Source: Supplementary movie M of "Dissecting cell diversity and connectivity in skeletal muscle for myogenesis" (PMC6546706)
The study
The authors separate cells from hind-limb muscle of 6–8-week-old male C57BL/6 mice by how fast they stick to collagen-coated dishes, giving rapidly adhering cells (RACs) and slowly adhering myogenic progenitor cells (MPCs). They grow these alone or mixed in Matrigel droplets as skeletal muscle organoids and ask what RACs do in that system.

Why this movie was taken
It is one of three recordings (MPCs alone, RACs alone, both mixed) used to compare contraction. This one is MPCs alone: a 20 µl droplet in 50% Matrigel, kept 24 h in growth medium, then about 2 weeks in low-serum differentiation medium. Single panel, transmitted bright-field light, described as 40×; no fluorescent marker or stain is mentioned. The black side bands are video borders. The yellow bar at lower right is a scale bar whose length is not readable. Frame interval and duration are not stated, and no clock is visible.

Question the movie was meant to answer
Does the MPC-only culture move or contract, and if so where, how strongly and how often?

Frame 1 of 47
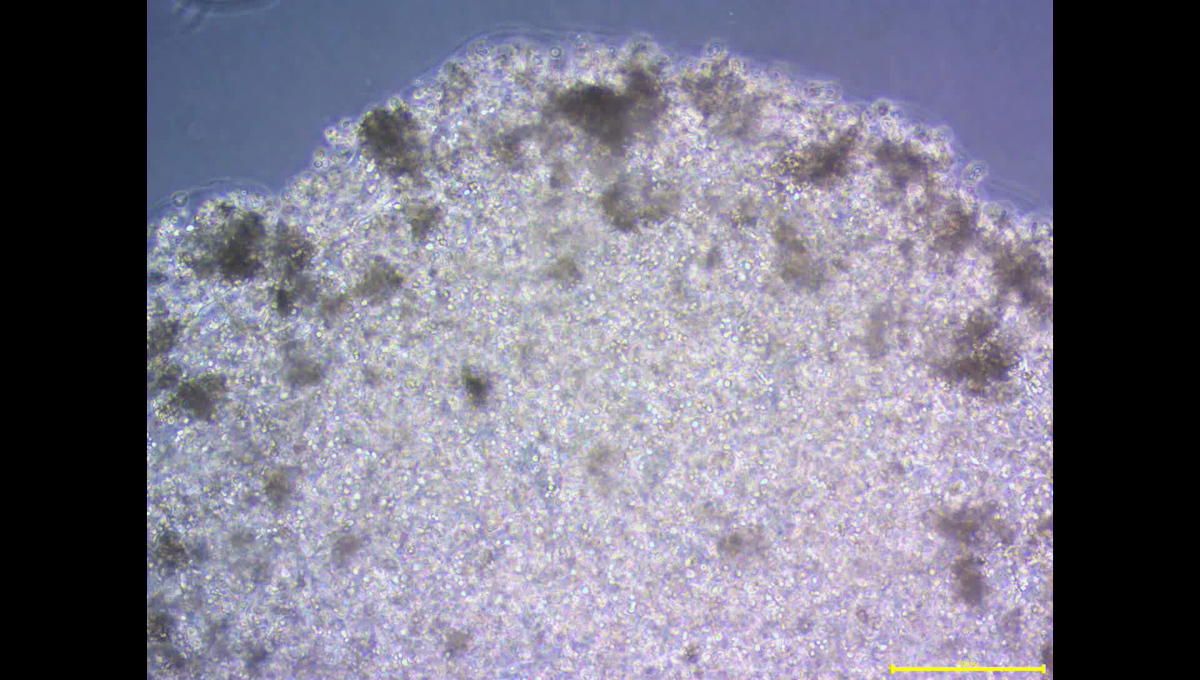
Myogenic progenitors, the satellite-cell lineage of adult muscle, have here been grown without their rapidly adhering neighbours in a Matrigel droplet. In other cultures, serum withdrawal makes such cells leave the cell cycle, fuse into multinucleated myotubes and assemble sarcomeres. Once the membrane, the calcium-releasing reticulum and the myofilaments are coupled, myotubes can twitch spontaneously without nerve input; expanded mouse satellite cells do so in 3D fibrin gels containing Matrigel (PMC6141091). The movie asks whether MPCs alone get that far here: contracting fibres should shorten repeatedly and drag the cells and gel attached to them.

After about two weeks of differentiation, the droplet is packed with small, round, refractile bodies, probably rounded cells mixed with debris from dead ones, and its rim is scalloped where cells bulge at the gel surface. Dark, light-blocking clumps, densest near the rim, are probably thick cell aggregates; better access to oxygen and nutrients there could favour them, though dying, compacted cells would look similar. Between two of the rim aggregates a short, loose band of roughly parallel elongated outlines follows the rim and could be myotubes, but no continuous bundle of fibres crosses the droplet. In unstained bright field at this low magnification, fusion and sarcomeres cannot be confirmed through such thickness, and thin fibres may be hidden. One frame cannot show contraction; the clumps and rim cells will serve as natural markers for any pull.

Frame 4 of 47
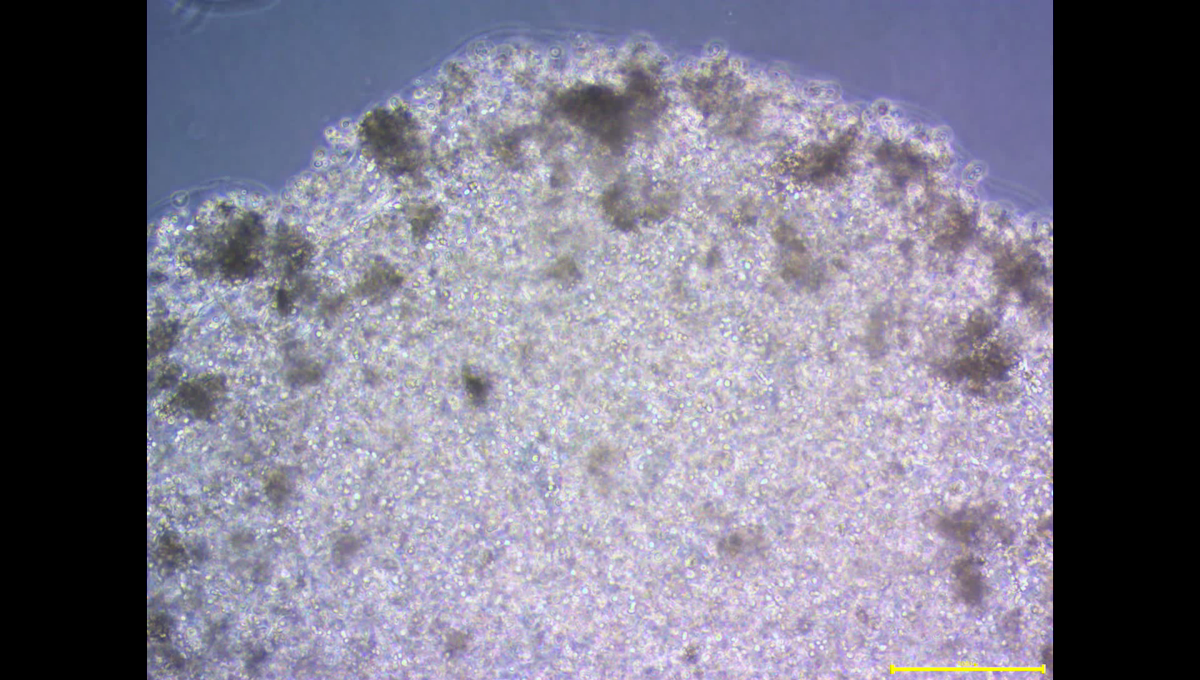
The MPC culture stays mechanically quiet over these first frames: no fibre visibly shortens, and the dark clumps, the cells bulging at the rim and the round bodies between them all keep their places relative to one another. A twitching myotube anchored in the gel should pull its neighbours toward it and let them spring back, and neither half of that cycle appears, even around the faint elongated outlines near the rim.

This stretch is too short to call the culture non-contractile. Spontaneous twitches in cultured myotubes can be separated by pauses of seconds or longer, and the frame interval here is unknown. Myotubes could be present but resting, too immature to couple excitation to contraction, or too weak or too deep to move the gel visibly; alternatively, few may have formed. Stillness alone cannot separate these possibilities.

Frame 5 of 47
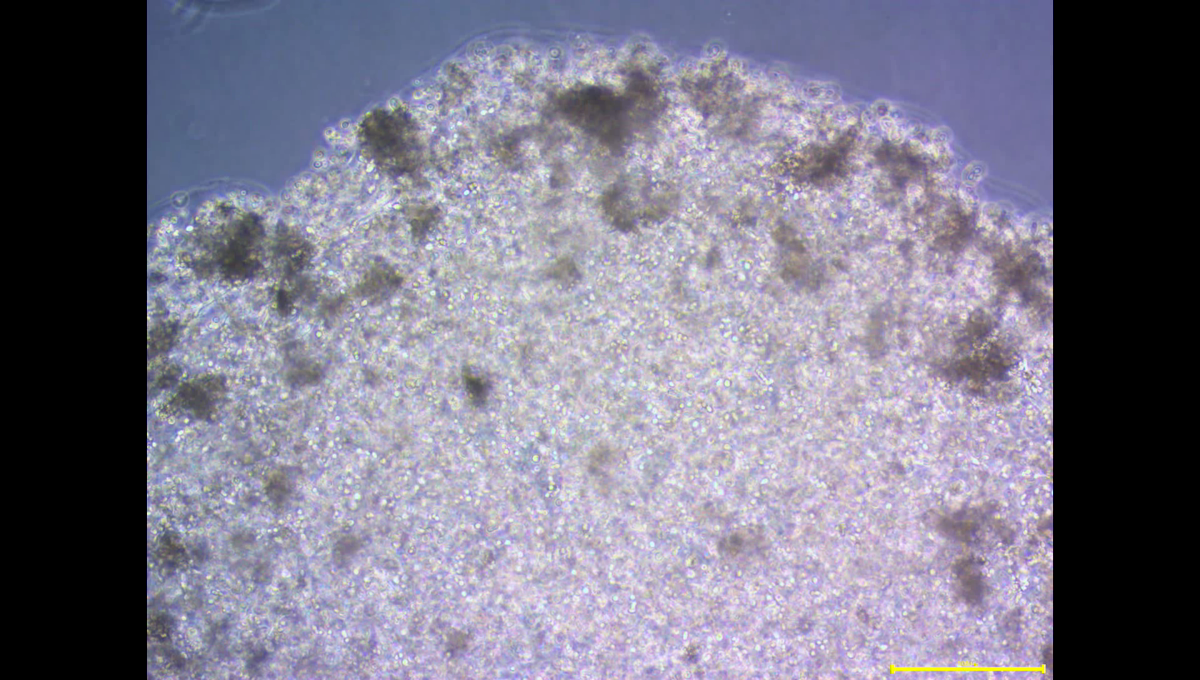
The MPC culture stays at rest across this interval, with no sign of a twitch. The large aggregates near the rim, the curved clump beneath them and the small dense clump deeper in the droplet hold their spacing to within about 2 µm. The individual round bodies between them can be matched one for one, and the faint elongated outlines by the rim neither shorten nor bend. A fibre pulling on the gel should move its nearest neighbours most and distant ones least, and no such local gradient appears. The whole field does sway by about a micrometre, the rim and the deeper gel in opposite directions, but the shift is nearly the same right across the droplet, as vibration read out line by line would give, and has no centre toward which cells are drawn.

This adds one more quiet interval rather than a new result. It argues against strong, continuous or rapidly repeating contraction in the visible part of the droplet so far, but infrequent twitches, or weak ones absorbed by the surrounding gel, remain possible. Why the cells are quiet, whether from poor fusion, immaturity or simple rest, is still open.

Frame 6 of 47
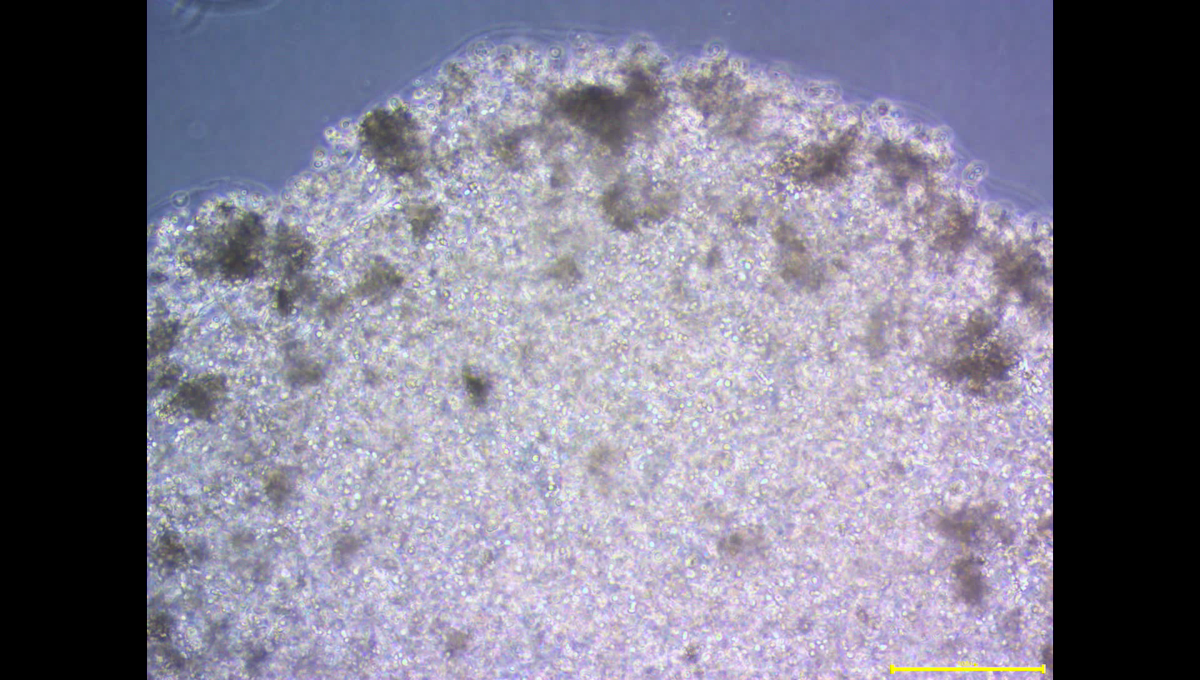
The MPC culture remains mechanically quiet, with no detectable contraction over this step. In the part of the rim where the faint elongated outlines lie, those outlines keep their length and course. The aggregates on either side, the small dense clump below them and the single cells protruding from the gel surface all keep their spacing. Slight differences in the texture of the clumps come without displacement of neighbouring cells, so they are not evidence of a pull.

If the outlines are myotubes, they are either at rest or generating too little force to deform the surrounding Matrigel visibly. They could equally be non-contractile elongated cells or strands of matrix, which unstained bright field cannot distinguish. This adds one more quiet interval; the longer quiet lasts, the less room there is for frequent twitching, but rare twitches are still possible.

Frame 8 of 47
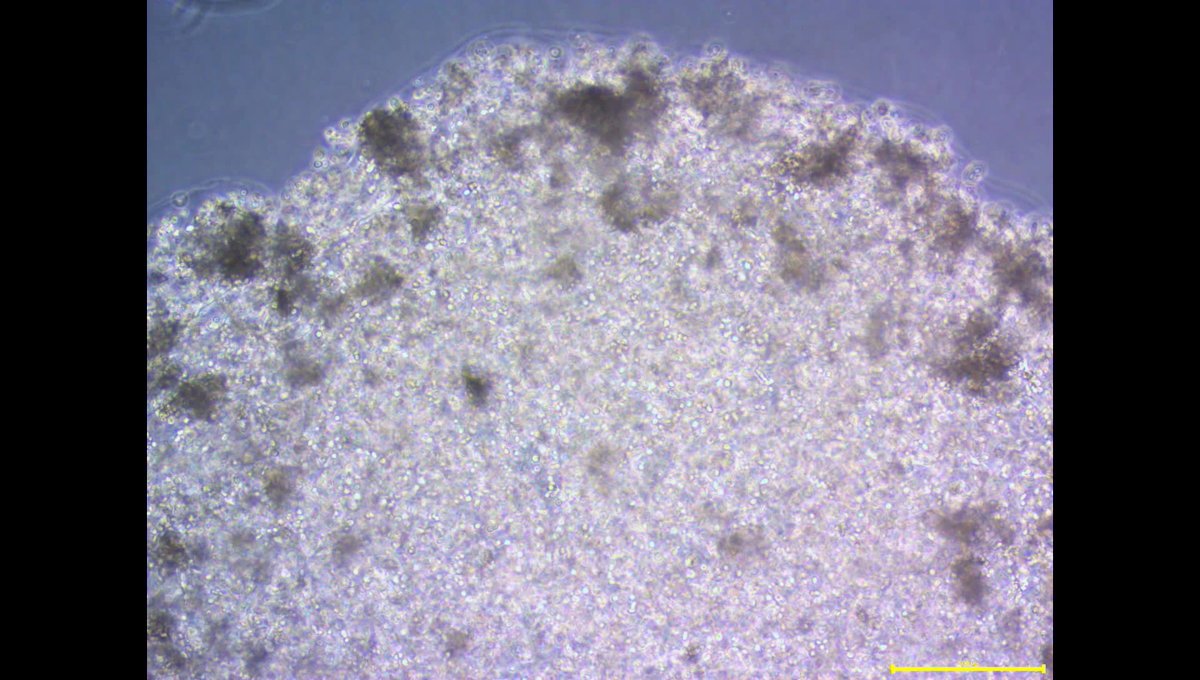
The MPC culture again shows no contraction. The aggregates along the rim, the small dense clump deeper in the droplet and the cells bulging from the gel surface keep their spacing, and the elongated outlines between the rim aggregates neither shorten nor straighten. No group of cells is pulled and then released, as a twitching fibre anchored in Matrigel would be expected to do.

The absence of slower change is also informative: the rim keeps its contour and the aggregates do not draw together, so there is no visible sustained pull compacting the gel over this interval. A steady tension already balanced by the stiffness of the matrix would look just as still, however, so this does not show that the cells are free of tension. Whether the MPCs failed to form coupled, contractile myotubes or formed ones that are resting remains unresolved.

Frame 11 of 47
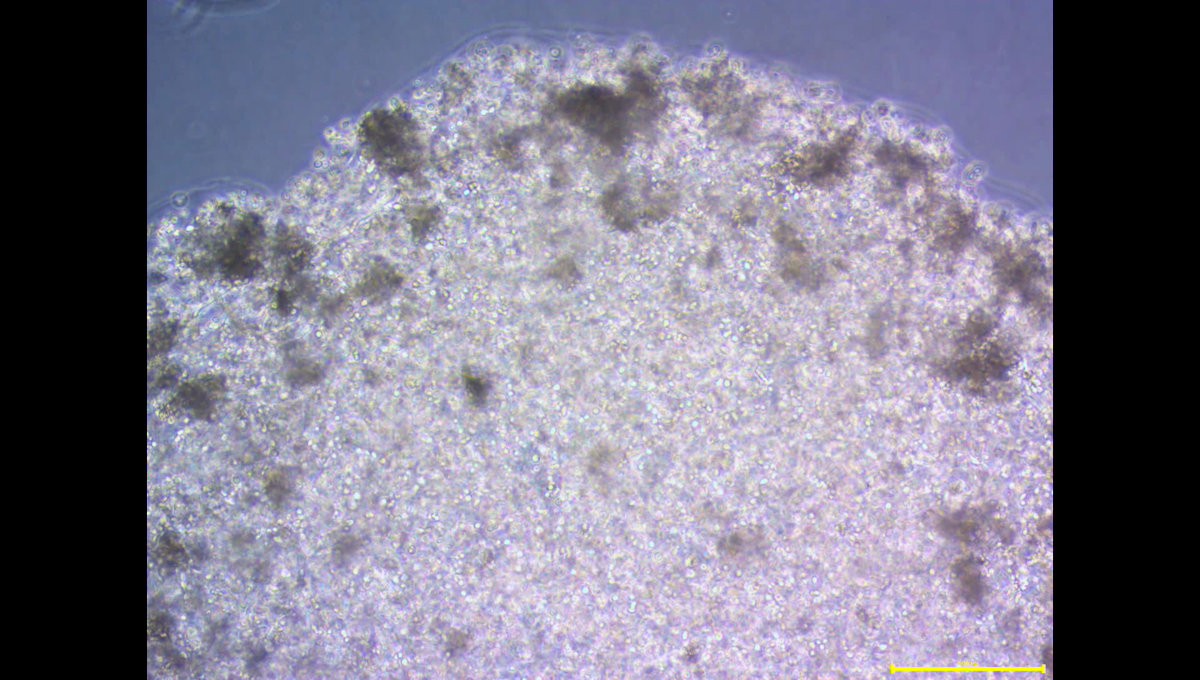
The MPC culture stays at rest through this interval, with no twitch and no brief pull-and-release between its start and end. The rod-shaped dark clump beneath the rim aggregates, the broader clumps around it and the small dense clump deeper in the droplet keep their shapes and spacing. The pale elongated outlines beside them keep their length.

The quiet covers both the crowded rim and the more uniform interior, so the visible part of the droplet shows neither a local twitching site nor a coordinated contraction. The single round bodies also stay put, which fits cells held in the gel or no longer alive, though the interval may simply be too short to reveal crawling. This further weakens the case for frequent, forceful twitching, but does not tell us whether myotubes are absent, immature or resting.

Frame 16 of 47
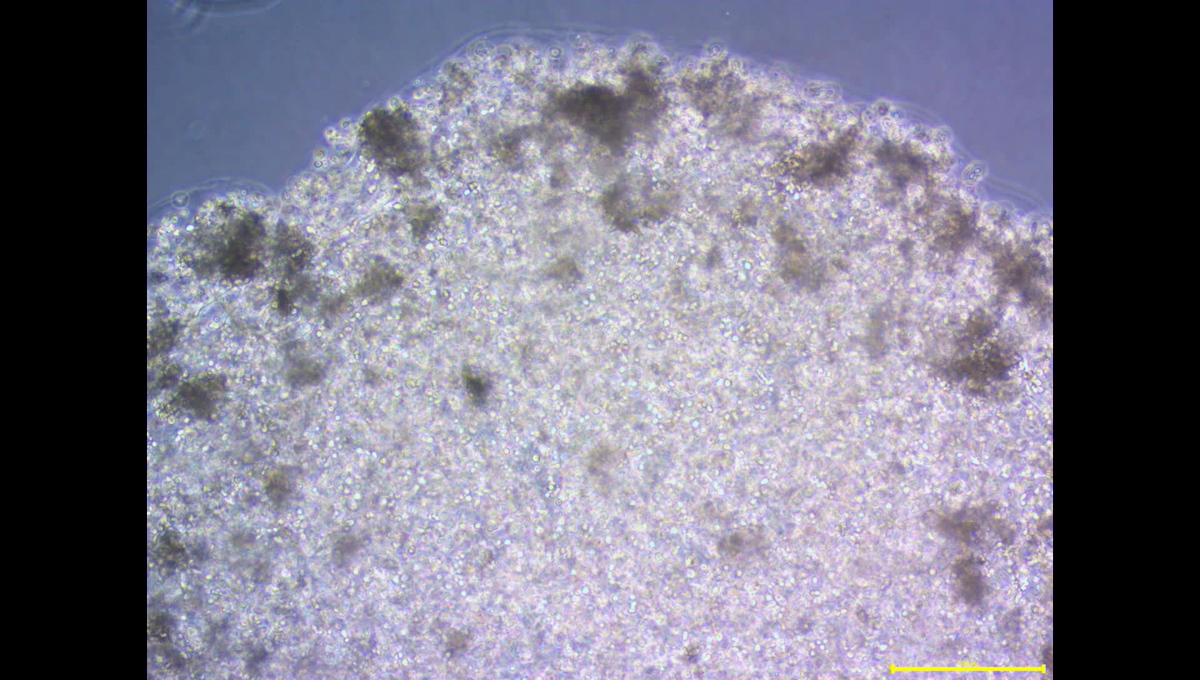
The MPC culture remains mechanically quiet through about the first third of the recording, with no twitch in this longer interval. The elongated outlines between the two large rim aggregates keep their length and course, and the aggregates, the small dense clump deeper in the droplet and the cells bulging from the gel surface hold their spacing at every step.

Sampling limits what this rules out. In other cultures a single myotube twitch is over within a fraction of a second, because calcium is quickly pumped back into the reticulum, so a brief one could fall between frames if they are widely spaced. A prolonged, tetanus-like contraction or a fast train of twitches would be harder to miss, and neither is seen. The MPCs therefore show no sign of sustained or regular contractile activity here, but whether they lack mature myotubes or simply hold resting ones is still unresolved.

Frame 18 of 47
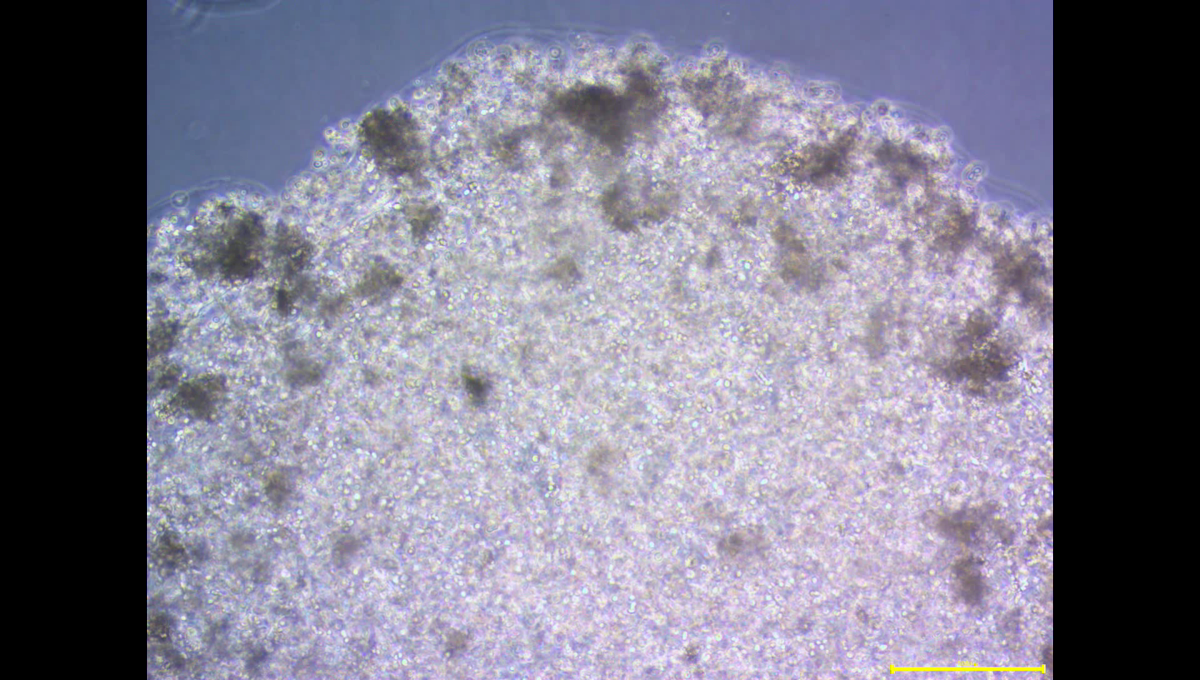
The MPC culture stays mechanically quiet over this short step. Along the flank of the droplet, from the aggregate-rich rim into an interior with few aggregates but just as many round bodies, the aggregates, the small dense clump and the round bodies between them keep their spacing, and no patch of gel is drawn in and released.

This region adds a modest point: the aggregates show no pulsing as units. If they contained fused, contractile myotubes firing together, their outlines should tighten and the adjoining cells should move with them, and neither happens here. They may therefore be mainly unfused or dying cells, or hold myotubes that are silent just now; bright field cannot see inside such dense clumps. The result remains a lack of visible contraction so far, not proof that the MPCs failed to differentiate.

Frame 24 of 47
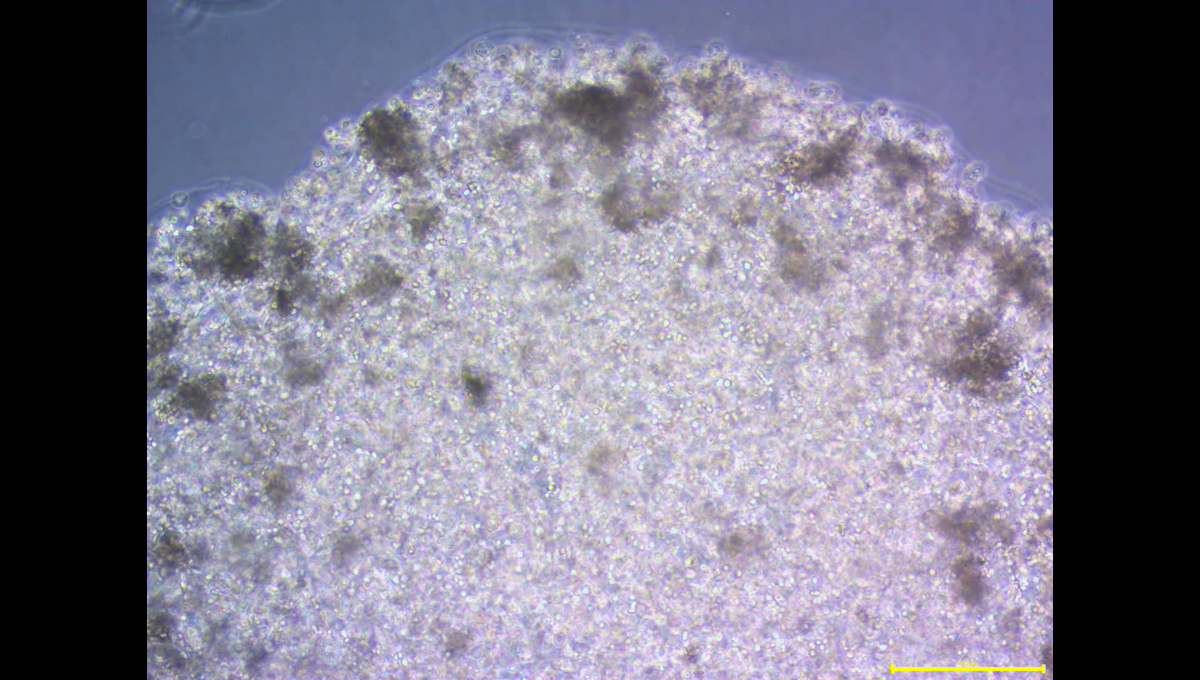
The MPC culture is still mechanically quiet at about the midpoint of the recording. In the flank and adjoining interior, the small dense clump, the fainter aggregates around it and the single round bodies between them keep their spacing at every step, so no fibre there is visibly pulling on the gel and letting it recoil.

One possible reason lies in how the cells are arranged. Myoblasts must touch and align to fuse, and a myotube needs firm anchorage at its ends to shorten against. Here most visible bodies remain round and separate, and alignment is limited to short runs of outlines on the flank, which would suit poor fusion or poor survival. In human cultures, fibroblast feeders improved sarcomere formation and the response of myotubes to electrical pulses, yet the unstimulated myotubes stayed still even with feeders (PMC8776910); the absence of RACs might therefore matter, but silence alone does not show that myotubes are missing. Silent myotubes hidden in the thickness remain possible.

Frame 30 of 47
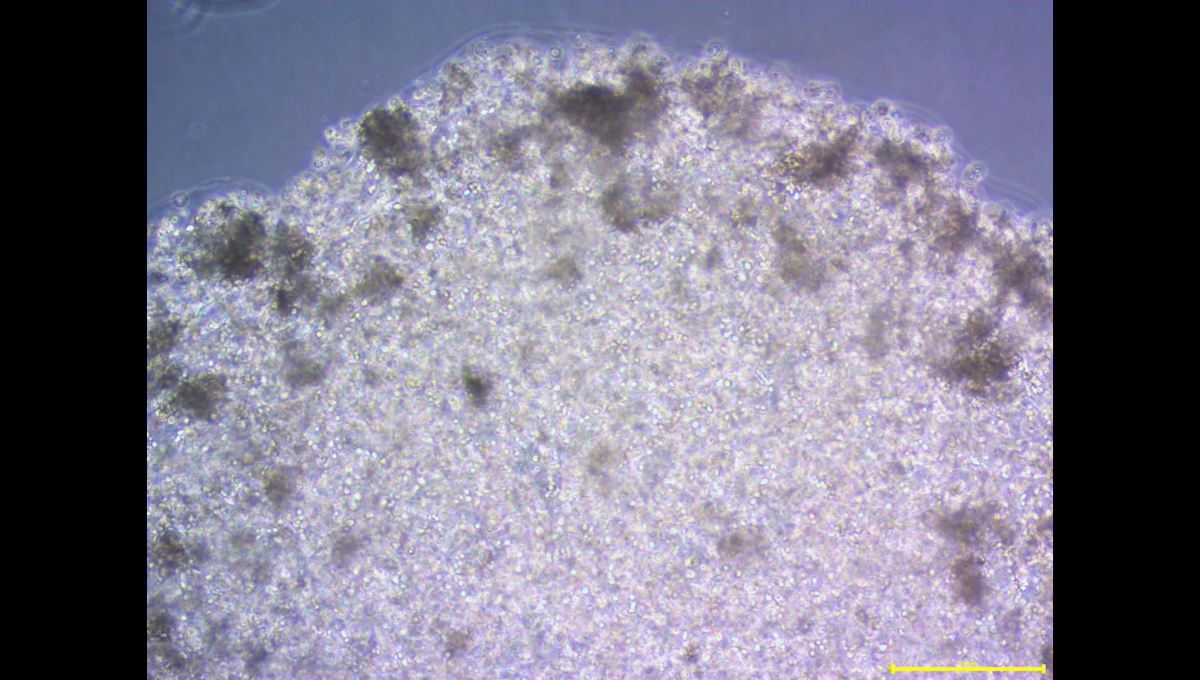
The MPC culture stays mechanically quiet through nearly two thirds of the recording, with no contraction in this interval. On the crowded flank, the rim aggregates, the rod-shaped clump beneath them and the small dense clump deeper in the gel hold their spacing at every step. A faint, thin strand running obliquely among the round bodies near the rod-shaped clump also keeps its course and length. Whether it is a thin myotube, another elongated cell or a matrix fibre, it is neither shortening nor being visibly tugged by a neighbour.

The continued quiet makes frequent, gel-moving twitches increasingly unlikely in this field. It does not separate failed fusion from immature or resting myotubes: that would take a marker of differentiation, such as myosin heavy chain, together with a test of whether electrical stimulation or calcium release can make the cells shorten.

